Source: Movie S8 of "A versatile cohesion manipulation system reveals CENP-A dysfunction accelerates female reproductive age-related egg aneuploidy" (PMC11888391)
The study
The authors made knock-in mice in which REC8, a meiosis-specific subunit of the cohesin complex that holds sister chromatids together, carries an FKBP12(F36V)-mClover3 tag. The tag lets REC8 be imaged or targeted for destruction, and chromosomes are then filmed in live eggs from young females.

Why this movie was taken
It shows a living, metaphase II-arrested REC8-FKBP12(F36V)-mClover3 egg expressing TRIM21 and injected with mRNA for a GFP nanobody fused to an antibody Fc. The nanobody binds mClover3, so TRIM21 should direct tagged REC8 for degradation (TRIM-Away). Control eggs, in a separate movie, received a Gephyrin nanobody. Grey is H2B-mScarlet, marking chromatids; REC8 is not shown. Single panel; confocal stacks about 40 µm deep, sections 1.5 µm apart (whether frames are projections is not stated). One frame every 6 min; printed clock 0 to 210 min, 0 being the start of imaging. Scale bar 10 µm.

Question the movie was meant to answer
How are the chromatids arranged, and does their arrangement change over time, when REC8 is targeted?

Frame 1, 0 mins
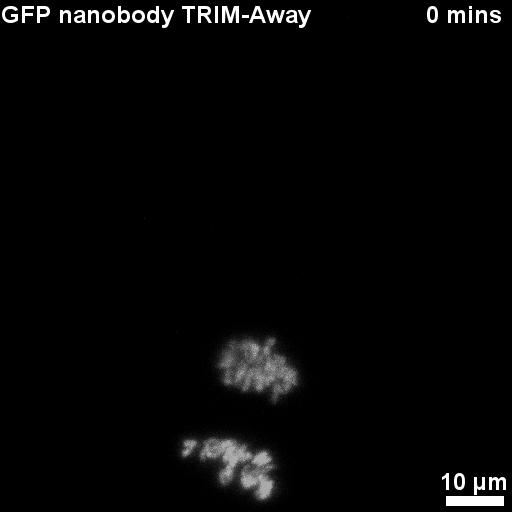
A mouse egg arrested in metaphase II holds 20 chromosomes, each a pair of sister chromatids still joined near their centromeres by REC8-cohesin. Spindle microtubules pull sister kinetochores toward opposite poles, and cohesin resists, so the tension keeps chromosomes balanced at the equator. Normally fertilisation lifts the arrest, and separase cleaves the remaining REC8 so sisters part in anaphase II. Here the GFP nanobody-Fc should bridge tagged REC8 to TRIM21, sending it to the proteasome without separase. The movie therefore asks whether REC8 is what holds sisters together, and what the spindle does with chromatids that lose it.

H2B-mScarlet marks two chromatin masses. The dimmer one, about 14 by 9 µm, is probably the egg's own metaphase II set; the brighter, clumpier one is probably in the first polar body, though no membrane is marked to confirm this. The egg's chromosomes form one compact group with short arms projecting from its edges, and none lies far away. They look gathered rather than scattered, but the group is broad, so the plate may be tilted or already loosened. Paired sisters cannot be told from single chromatids here. Because zero is the start of imaging and REC8 is not shown, how much has already been degraded is unknown.

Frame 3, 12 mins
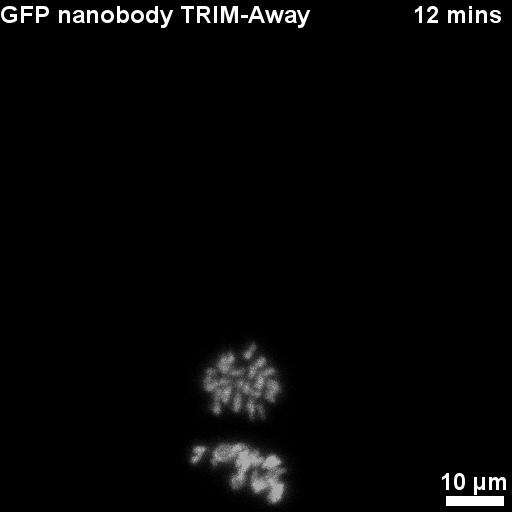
The egg's chromosomes stay gathered but become individually distinguishable: the packed group opens into a rounder cluster of short rods with dark gaps between them, already beginning at 6 min. Nothing has been carried to distant poles, and no two sets part as they would in anaphase II.

Turning of the spindle is the simpler reading so far. The group's long axis stays about 13-14 µm while its short axis grows from about 9 to 11 µm, as expected if a flat plate is coming face-on and its chromosomes are seen spread out like a rosette. The whole group also moves roughly 5 µm relative to the probable polar body chromatin, which keeps its shape, so the spindle is moving within the egg. REC8 loss may be contributing, by freeing sisters to shift independently as microtubules pull without an opposing partner. Rods cannot be counted reliably enough to tell 20 pairs from 40 singles. Chromatids wandering far from the group, or an increasing number of separate small bodies, would favour cohesion loss.

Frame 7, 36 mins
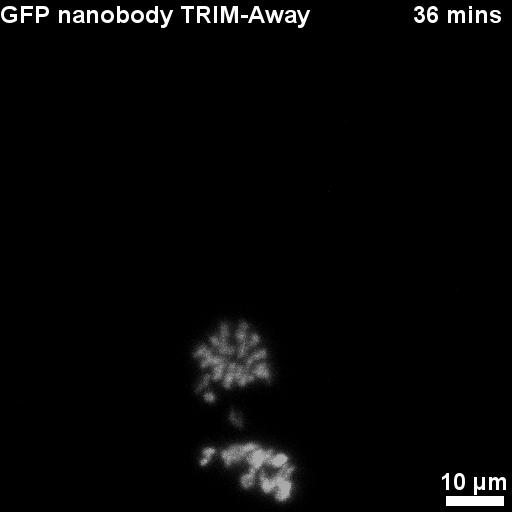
The egg's chromosome group begins to lose individual members, as would happen if REC8 no longer held some sisters together. A chromatid without its partner has nothing to pull against, so microtubules could draw it off the equator. By 18 min one small body sits apart at the group's edge, and at 24 min a second, fainter one projects beyond the group on the side facing the probable polar body. By 36 min the second is isolated by a clear gap of about 3 µm. It changes little in distance from the polar body chromatin after 24 min, so much of the later gap comes from the main group shifting away.

Rotation of an intact plate explains these detachments less well, but a few strays do not prove cohesion loss: in a DMSO-treated control egg from the same study, one or two bodies also leave the plate by several micrometres for 30-40 min and then rejoin it. The isolated body here carries about 1/37 of the egg set's H2B signal, nearer the 1/40 expected of a single chromatid than the 1/20 of a pair, although depth could dim it. Most chromosomes remain together as a radiating rosette, with no anaphase-like division into two sets.

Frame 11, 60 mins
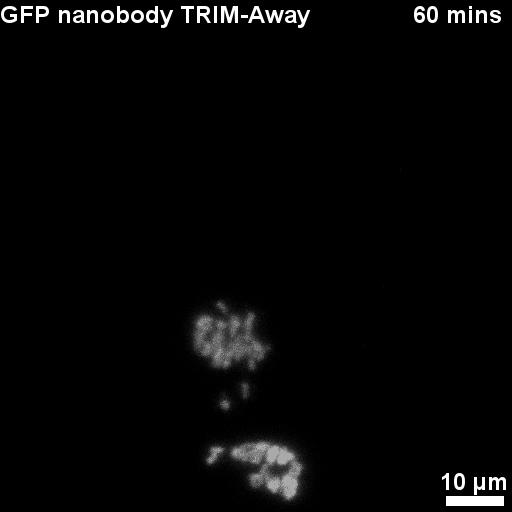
The egg's chromosomes now behave as individuals, repeatedly leaving the main group rather than parting together. Bodies at its edge change from frame to frame. The stray isolated at 36 min is gone by 42 min, a rod stands clear of the group's flank at 48 min and is absent at 54 min, and two more then appear on the side facing the probable polar body. By 60 min these lie about 3 and 6 µm from the group, while a small body has come off the opposite side.

This suits single chromatids that have lost REC8: lacking a sister's counter-pull, each could be drawn poleward, then swing back as its microtubule attachments change. A return is not proven, since 6 min steps lose identities and a stray could leave the imaged depth. Simple rotation of an intact plate now fits poorly.

The rosette has become less radial and slightly flatter, probably from spindle turning plus loosening. Most chromosomes stay gathered, with no anaphase-like division.

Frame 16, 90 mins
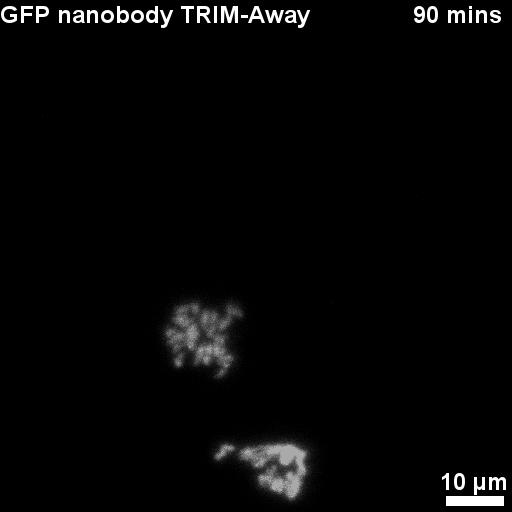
The egg's chromatids now appear to make excursions and return, probably because those that leave the equator stay attached to spindle microtubules. The two strays facing the probable polar body persist at 66 min, the farther one slightly more distant, each carrying about 1/36-1/38 of the egg set's H2B signal, which suits single chromatids. By 72 min both are gone and two rods project from the group at closely matching lateral positions; if they are the same chromatids, they moved about 2 and 6 µm in 6 min. Another small body lies off this side at 78 min and is absent by 84 min. In other mouse eggs with partly degraded REC8, many scattered chromatids were tracked back to the equator (PMC9858517), but return alone does not show cohesion loss, since a chromosome also leaves and rejoins the plate in the study's DMSO control.

Around 72-78 min many rods lie parallel, probably along the spindle axis, and at 78 min they form two rows about 3.6 µm apart, perhaps sisters drawn slightly apart across a plate seen edge-on. The rows do not separate further, so this is not anaphase. By 90 min the rods point in mixed directions with irregular gaps, though the group is still about 12-13 µm across. Spindle turning may contribute.

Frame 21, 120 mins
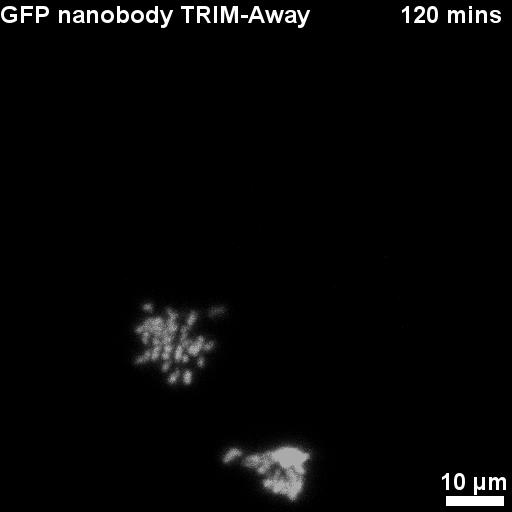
The egg's chromatids are now being drawn off the group on both sides, as expected if singles without REC8 are pulled toward whichever pole holds them. From 96 min the group loosens, and by 102 min three small bodies lie off the flank away from the probable polar body. At 108 min two parallel rods stand clear of the opposite side, together carrying about 1/18 of the set's signal, so they could be an intact pair, parted sisters or unrelated singles. By 114 min only one compact body, about 1/38 of the signal, is isolated there, about 3-4 µm out, so if they were a pair they have come apart. At 120 min it is gone and two short rods sit close to the group, so return is plausible, though identities are lost between frames.

Many rods share an orientation roughly in line with these excursions, probably the spindle axis, suggesting that microtubules still hold them. With strays included the set spans about 17 µm, no wider than at 60-66 min, but more rods are separately visible, consistent with further cohesion loss, though viewing angle may contribute. Most remain central, with no anaphase-like division. The polar body chromatin stays nearly still, so whole-field drift cannot explain the scrambling.

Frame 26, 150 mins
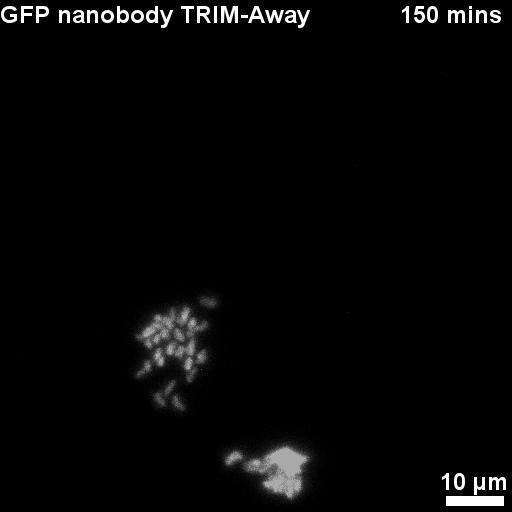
The egg's chromatids now accumulate off the group instead of only visiting its edge, so the spindle is probably recentring them less effectively as REC8-dependent pairing fails. At 126 min the two rods near the polar body side have merged into a tighter set of parallel rods, another likely return. The group then stretches toward the polar body at 132 min. One rod stands clear on that side at 138 min, two at 144 and three at 150, while a dim rod lies about 4 µm off the opposite side. With strays the set now spans about 20 µm, its widest yet, though most rods remain central.

The three strays lie close together at differing angles and get no farther out, perhaps because they hover near a pole; the spindle is unmarked, so this is a guess. About 25 bodies can be resolved throughout, as in the preceding 24 min. That favours separated sisters, as does the strays' share of the H2B signal, about 1/35-1/38 each when isolated, although the arms of one pair could be counted twice. The uneven, staggered departures still do not resemble anaphase.

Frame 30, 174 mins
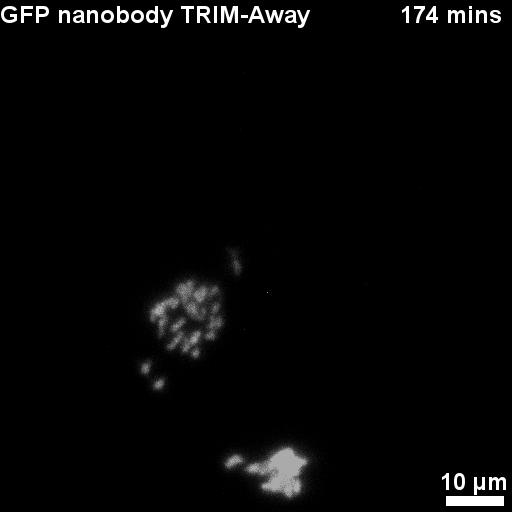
The egg's chromatids now occupy both ends of an axis through the main group, as expected if singles without REC8 are held by opposite spindle poles. The bodies facing the probable polar body persist as a cluster throughout. One lies closer to the group at 168 min, and only two strays remain there at 174, so recentring probably still occurs. The stray on the opposite side moves steadily outward, from about 9 to 12 µm from the group's centre, appearing as two bodies by 162 min and as a faint in-line pair at 174, perhaps leaving focus. These could be two singles or an unseparated pair.

The set now spans about 25-27 µm. Measured mouse metaphase II spindles averaged about 23 µm in one study (PMC2556383), so the outermost strays could lie at or slightly beyond the poles, but with the spindle unmarked this remains a guess. The group and strays shift together relative to the polar body chromatin, suggesting that a moving spindle carries them all. Most chromatids remain in a loose, rounder central cluster about 13 µm across, so the poles gain a few members without anaphase.

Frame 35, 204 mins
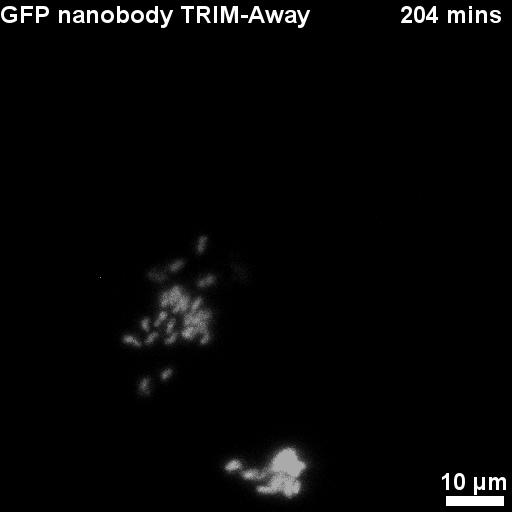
The egg's plate is now breaking up, probably because too few sister pairs remain to balance the spindle's pull. The change is uneven. Until 192 min most chromatids stay central, and one of the two strays facing the probable polar body moves back about 5 µm over 12 min to rejoin the group. This is the clearest return so far, because it can be followed through successive frames, and suggests that microtubules still recentre chromatids.

By 198 min a file of rods extends from the opposite side, and by 204 min about five bodies, some very dim, lie beyond it. Two remain toward the polar body: one is probably the stray that stayed out throughout, and the other left the group's near edge at 198 min. The set spans about 28 µm, and the central cluster is ragged, with small separate rods along one flank. Their size and number fit single chromatids, although tilt and depth limit counting. Scattering to both sides without two matched sets still argues against separase-driven anaphase II. In the study's Gephyrin nanobody control the chromosomes remain one narrow plate over the same period, which supports REC8 targeting as the cause.

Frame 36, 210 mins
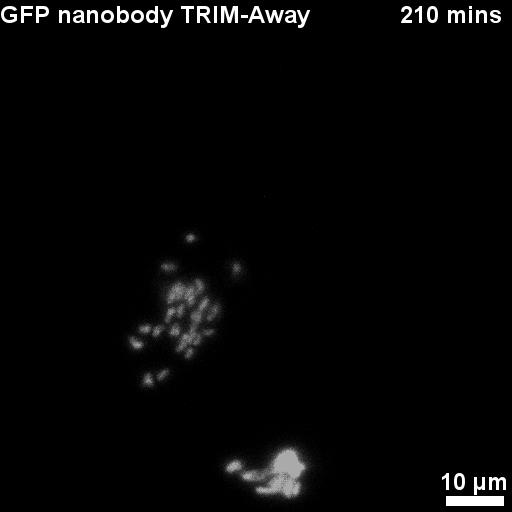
The egg ends the movie with its chromatids scattered along and around the probable spindle, and the plate has not re-formed. Over the last 6 min the two dense clumps in the central cluster loosen into mostly separate short rods at mixed angles. With the strays included, more than 20 bodies can be made out, which again favours single chromatids over 20 intact pairs.

Movement still goes both ways. On the side away from the probable polar body, about five strays become three. One rod probably rejoins the cluster's edge, and a barely visible body brightens, likely by moving in depth. Two bodies persist on the polar body side and three off the flank, so the set still spans about 26 µm.

The spindle therefore probably still holds and moves chromatids without stable two-sided attachment. No two matched sets form, so the egg probably remains arrested while its sisters separate. The Gephyrin control egg still has one compact plate, about 12 µm long, at this time, so imaging and TRIM21 expression alone are unlikely to explain the scatter.

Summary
A metaphase II mouse egg balances its sister chromatids at the spindle equator because cohesin resists the opposing pull of microtubules. Here TRIM21 should remove tagged REC8, the cohesin subunit expected to provide that resistance. At 0 min the egg's chromosomes form one compact group about 14 by 9 µm. By 12-18 min they open into a rosette, mostly explained by the plate turning face-on, and from 18-36 min a few bodies leave the edge. From 48 to 120 min small bodies repeatedly appear beside the group and disappear, probably as lone chromatids move poleward and are recentred. Strays then accumulate, first facing the probable polar body (138-150 min), then at both ends of a 25-27 µm axis by 174 min. From 198 min the central cluster becomes ragged, and at 210 min short rods lie scattered over about 26 µm. No two matched sets part, so sisters probably separate singly, without anaphase. Spindle and REC8 were not visible.

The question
Yes, the arrangement changes: a compact group at 0 min becomes a scattered array by 210 min. Strays appear from 18-36 min, lie on both sides by 174 min and are most numerous at 198-210 min. About 25 resolvable bodies from 96 min, and isolated bodies that each carry about 1/30-1/40 of the set's signal when in focus, favour separated single chromatids over 20 intact pairs; depth and display range limit both measures. Back-and-forth movement alone is weak evidence, because one or two bodies also leave and rejoin the plate in the study's DMSO control egg. In the Gephyrin control egg the chromosomes stay one narrow plate for 210 min with no isolated strays, and an egg in which dTAG-13 targets the same REC8 tag also scatters strays to both sides. This supports REC8 targeting as the cause, but each is one egg, REC8 loss is not shown and kinetochores are unmarked.

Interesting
1. The egg's chromatids move away from the probable polar body chromatin, from about 15 µm at 12 min (17 µm at 0) to 32 µm at 210 min; the DMSO and dTAG-13 eggs show no comparable sustained move. The spindle may be losing its cortical position, or the polar body may be shifting, since its chromatin also moves about 7 µm within the field. Separation: confident; cause: unsure. Test: label actin, membrane and tubulin in several eggs.

2. The polar body chromatin merges from distinct clumps (0, 36 min) into a denser mass (120-210 min), its projected area falling by about a quarter. Polar body chromatin in the DMSO and dTAG-13 eggs changes little after 25 min, so this is not simply time under the microscope. It may be degenerating; rotation or overlap could contribute, and signal near display saturation hides any brightening. Moderately sure of compaction. Test: DNA-damage and caspase markers, and three-dimensional volume measurements.

3. Most chromatids stay central until about 192 min although strays appear early, and one stray returns about 5 µm in 12 min. In earlier work, partial REC8 degradation left most singles near the equator and about 62% of misaligned ones returned within 3 h, fewer when actin was disrupted (PMC9858517). Degradation here may therefore be gradual or incomplete, with actin and microtubules recentring singles. Moderately sure of the pattern, unsure of the cause. Test: track kinetochores with REC8 and tubulin, with and without cytochalasin D.

